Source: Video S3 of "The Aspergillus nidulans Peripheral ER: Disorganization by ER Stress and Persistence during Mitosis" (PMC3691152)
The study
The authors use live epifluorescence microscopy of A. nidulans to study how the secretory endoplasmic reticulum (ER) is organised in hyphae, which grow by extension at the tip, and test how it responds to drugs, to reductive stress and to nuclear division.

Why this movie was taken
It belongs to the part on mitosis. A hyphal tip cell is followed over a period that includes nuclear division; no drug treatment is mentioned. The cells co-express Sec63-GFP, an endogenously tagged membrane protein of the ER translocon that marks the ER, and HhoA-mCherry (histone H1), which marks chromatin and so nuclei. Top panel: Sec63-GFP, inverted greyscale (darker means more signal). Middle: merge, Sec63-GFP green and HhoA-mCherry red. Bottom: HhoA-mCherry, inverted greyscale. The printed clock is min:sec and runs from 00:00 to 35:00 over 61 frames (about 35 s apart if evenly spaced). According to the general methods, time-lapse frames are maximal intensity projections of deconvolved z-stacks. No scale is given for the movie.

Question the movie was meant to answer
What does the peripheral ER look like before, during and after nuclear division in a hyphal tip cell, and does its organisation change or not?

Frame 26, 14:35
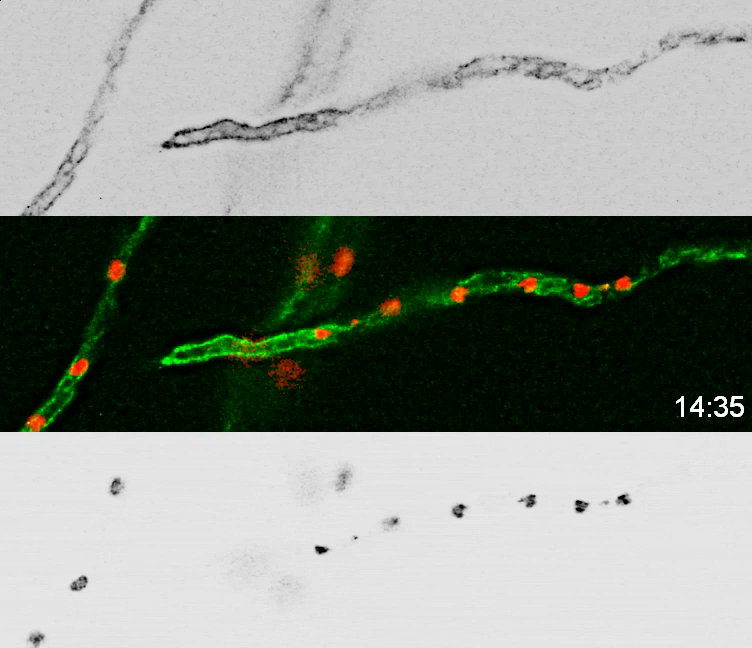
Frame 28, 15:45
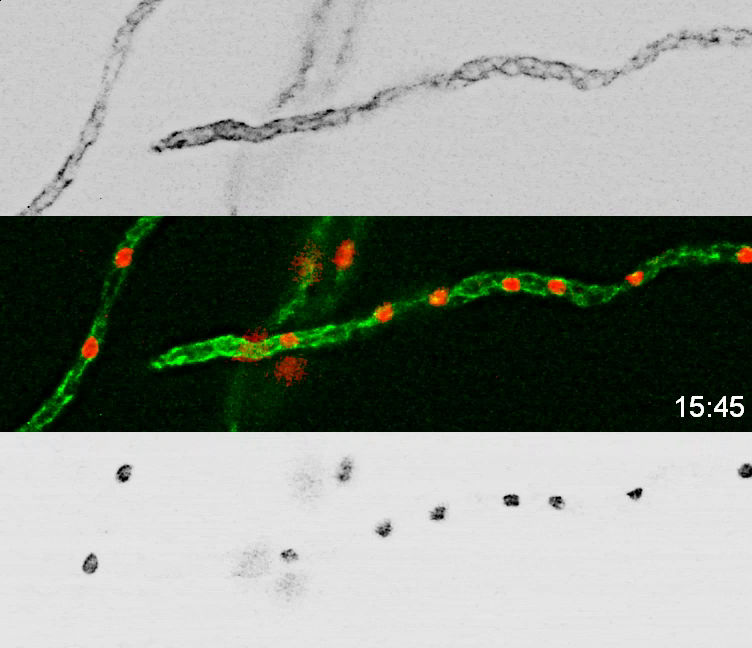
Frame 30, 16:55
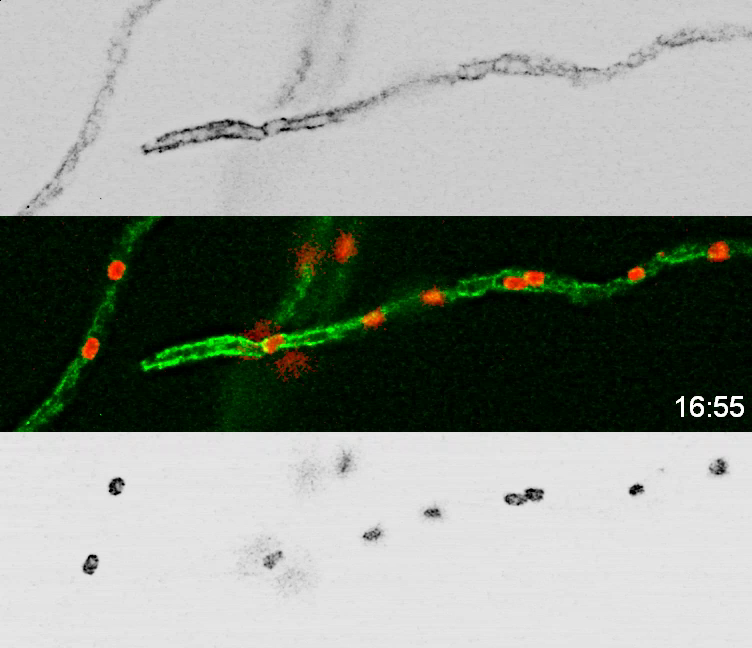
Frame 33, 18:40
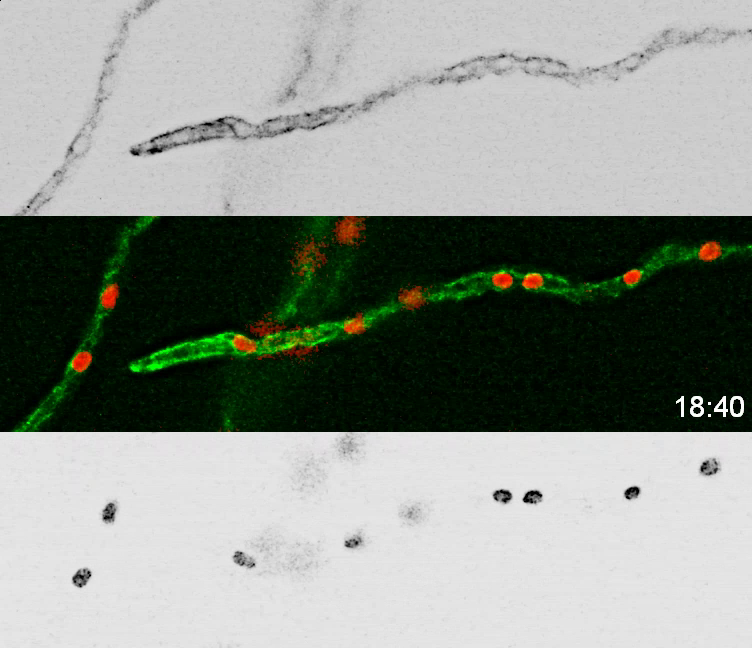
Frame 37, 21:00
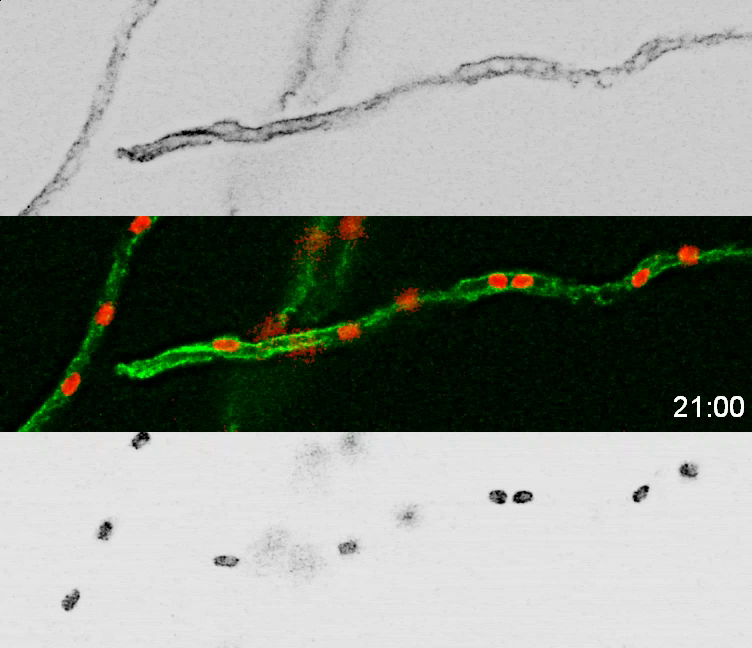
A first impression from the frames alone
Neighbouring non-sister nuclei stay closer together than sisters for about 20 minutes after mitosis. Seen: after anaphase the closest neighbours are the rear daughter of one division and the front daughter of the next. The fourth and fifth nuclei touch, part, and are nearly touching again at the end. The second and third drift apart and then close up. The gaps inside the original sister pairs (first-second, third-fourth) stay about twice as long or more. Established: dynein and microtubules are needed to distribute nuclei in A. nidulans. Inference: even spacing is not restored by simple mutual repulsion in this window. Either the long anaphase spindle leaves a lasting imprint on the array, or neighbouring non-sisters are actively held or repeatedly drawn together. Caveats: this is one hypha with three divisions, and identities after the first contact are uncertain because the two nuclei may have slid past each other.

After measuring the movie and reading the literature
Some unrelated nuclei stay closer than sisters
In one growing fungal tip cell, two of the three visible gaps between nuclei from different divisions stayed shorter than the neighbouring sister gaps for most of 20 minutes, but the third did not and neither of two such gaps in a second hypha did, so long division spindles followed by irregular drifting are probably enough to explain it.

The tests that would settle the cause cannot be run here: marked nuclei, many cells, a microtubule label. The wider claim, that non-sisters stay closer than sisters, came out against in 3 of 5 measurable gaps in two hyphae.

What is seen. In the long hypha three nuclei divide nearly together. Parents stood 123 and 157 px apart, and soon afterwards sisters were 74-99 px apart. Because sisters move apart by more than half the parental spacing, the rear daughter of one division tends to land near the front daughter of the next. Fig 8B prints this stage without comment.

For two gaps the order largely lasts. Gap 2-3 is shorter than both flanking sister gaps in 32 of 36 frames, gap 4-5 in 35 of 36. Nuclei 4 and 5 touch at frame 29, part to 57 px by frame 45, and are back at about 27 px at the end.

What speaks against it. The reader's twofold difference fails for 2-3, which roughly equals sister gap 3-4 in frames 41-45. The third gap, 6-7, was left out: it starts longer than sister gap 5-6, shrinks to 46 px and ends at 136 against 82, and is the shorter one in only 20 of 35 frames. In the left hypha a non-sister is closer in 5 of 6 frames just after division, but this is lost within minutes; the other non-sister is farther than the sister in 18 of 20 later frames.

What explains it. Nuclei simulated as independent wanderers, from the frame-28 positions, keep both gaps shortest at the observed level in 14-57% of runs, against 2-7% from an even start. At the measured step size it is 20-23%, so the model allows the result but does not predict it. The geometry matches the mean gap only: individual predictions of 38 and 81 px miss the measured 56 and 45. The second approach of 4 and 5 is rare in the model (0-16%), though chosen after being seen. That leaves a small chance of a link between some pairs.

Of the reader's two explanations, a lasting imprint of anaphase is supported in a weak, passive form; active holding is untested and unsupported. Even spacing is not restored in this hypha within 20 min, but weak repulsion is not excluded. Focus affects nucleus 3, a crossing hypha affects nucleus 2, and 4 and 5 may have swapped; none of these makes 4-5 sisters.

The nearest paper opened, PMC4492595, covers daughter separation in the same fungus, not later spacing in the passages read. My searches missed work I recall, so absence from print is not shown. This is a modest, mostly geometric effect in part of one array.

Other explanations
1. Active holding or repeated drawing together of non-sisters, for example by microtubules (about 8%). For: 4-5 meet, part and meet again; rare in the null. Against: only 2 of 5 non-sister gaps; 6-7 swings between 46 and 136 px; left hypha 18 of 20 frames the other way. Untested: no microtubule label.

2. Local geometry or cytoplasmic flow, nuclei caught at a bend or crossing (about 12%). For: nucleus 2 stays at x about 310-320 from frame 44, at the crossing with another hypha, while nucleus 3 advances from 393 to 355. Against: 4-5 is not at the crossing. May act together with the favoured explanation. Untested: no flow marker.

3. Projection or focus artefact (about 5%). For: nucleus 3 is blurred, so depth could shorten 2-3. Against: 4-5 is sharp; depth would also shorten 3-4.

4. Swap of nuclei 4 and 5 at the frame-29 contact (separate question, perhaps 20%). They lie partly side by side and order cannot be proved. A swap would not make them sisters, but would mislabel 3-4 and 5-6 as sister gaps afterwards.

5. Strong mutual repulsion restoring even spacing within 20 min: not seen in the long hypha, which ends at 126, 46, 127, 27, 82, 136 px. But gaps 1-2 to 3-4 came near even in frames 41-45, so weak repulsion is not excluded.

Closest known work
NEAREST OPENED: PMC4492595 (passages): A. nidulans mitotic exit and nucleokinesis, daughters formed on either side of a central nucleolar structure. Same organism and separation step; passages read give no spacing to neighbours or later order. What is left as new: the measured non-sister v sister gaps over the following 20 min in one hypha, with counter-cases.
PMC3691152 (source, opened): same movie, ER result only.
PMC4767323 (opened at passages): Candida albicans; one sister stays and the other migrates to the daughter compartment. Different organism, no non-sister pairing.
PMC3869923 (opened at passages): A. nidulans nuclear transport, nothing on spacing there.
PMC8950801 (abstract only): basidiomycete kinesins; mentions extensive microtubule-dependent nuclear separation at telophase.
PMC3728435 (abstract only): earlier proposals that radiating microtubules set regular spacing in plant syncytia.
From memory, leads only, not returned by the searches: Ashbya work on nuclear repulsion and bypassing, and early A. nidulans nuclear-traffic imaging. These may already contain such distances.

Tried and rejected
Threshold tracking alone failed when 4 and 5 touched, so they were split by two-cluster fitting. A first tip tracker and simulation gave no output and were redone. The call-30 persistence cut-off (88% of frames) sat just above the observed 29 of 33, so it was rerun at the exact level. Repeats in S1 and S2 were dropped for lack of chromatin. Duplicate frames rejected. A bare chance figure (2/15) was not used because it ignores starting geometry and frames are not independent. Searches for Ashbya repulsion and Aspergillus spacing papers did not return them.

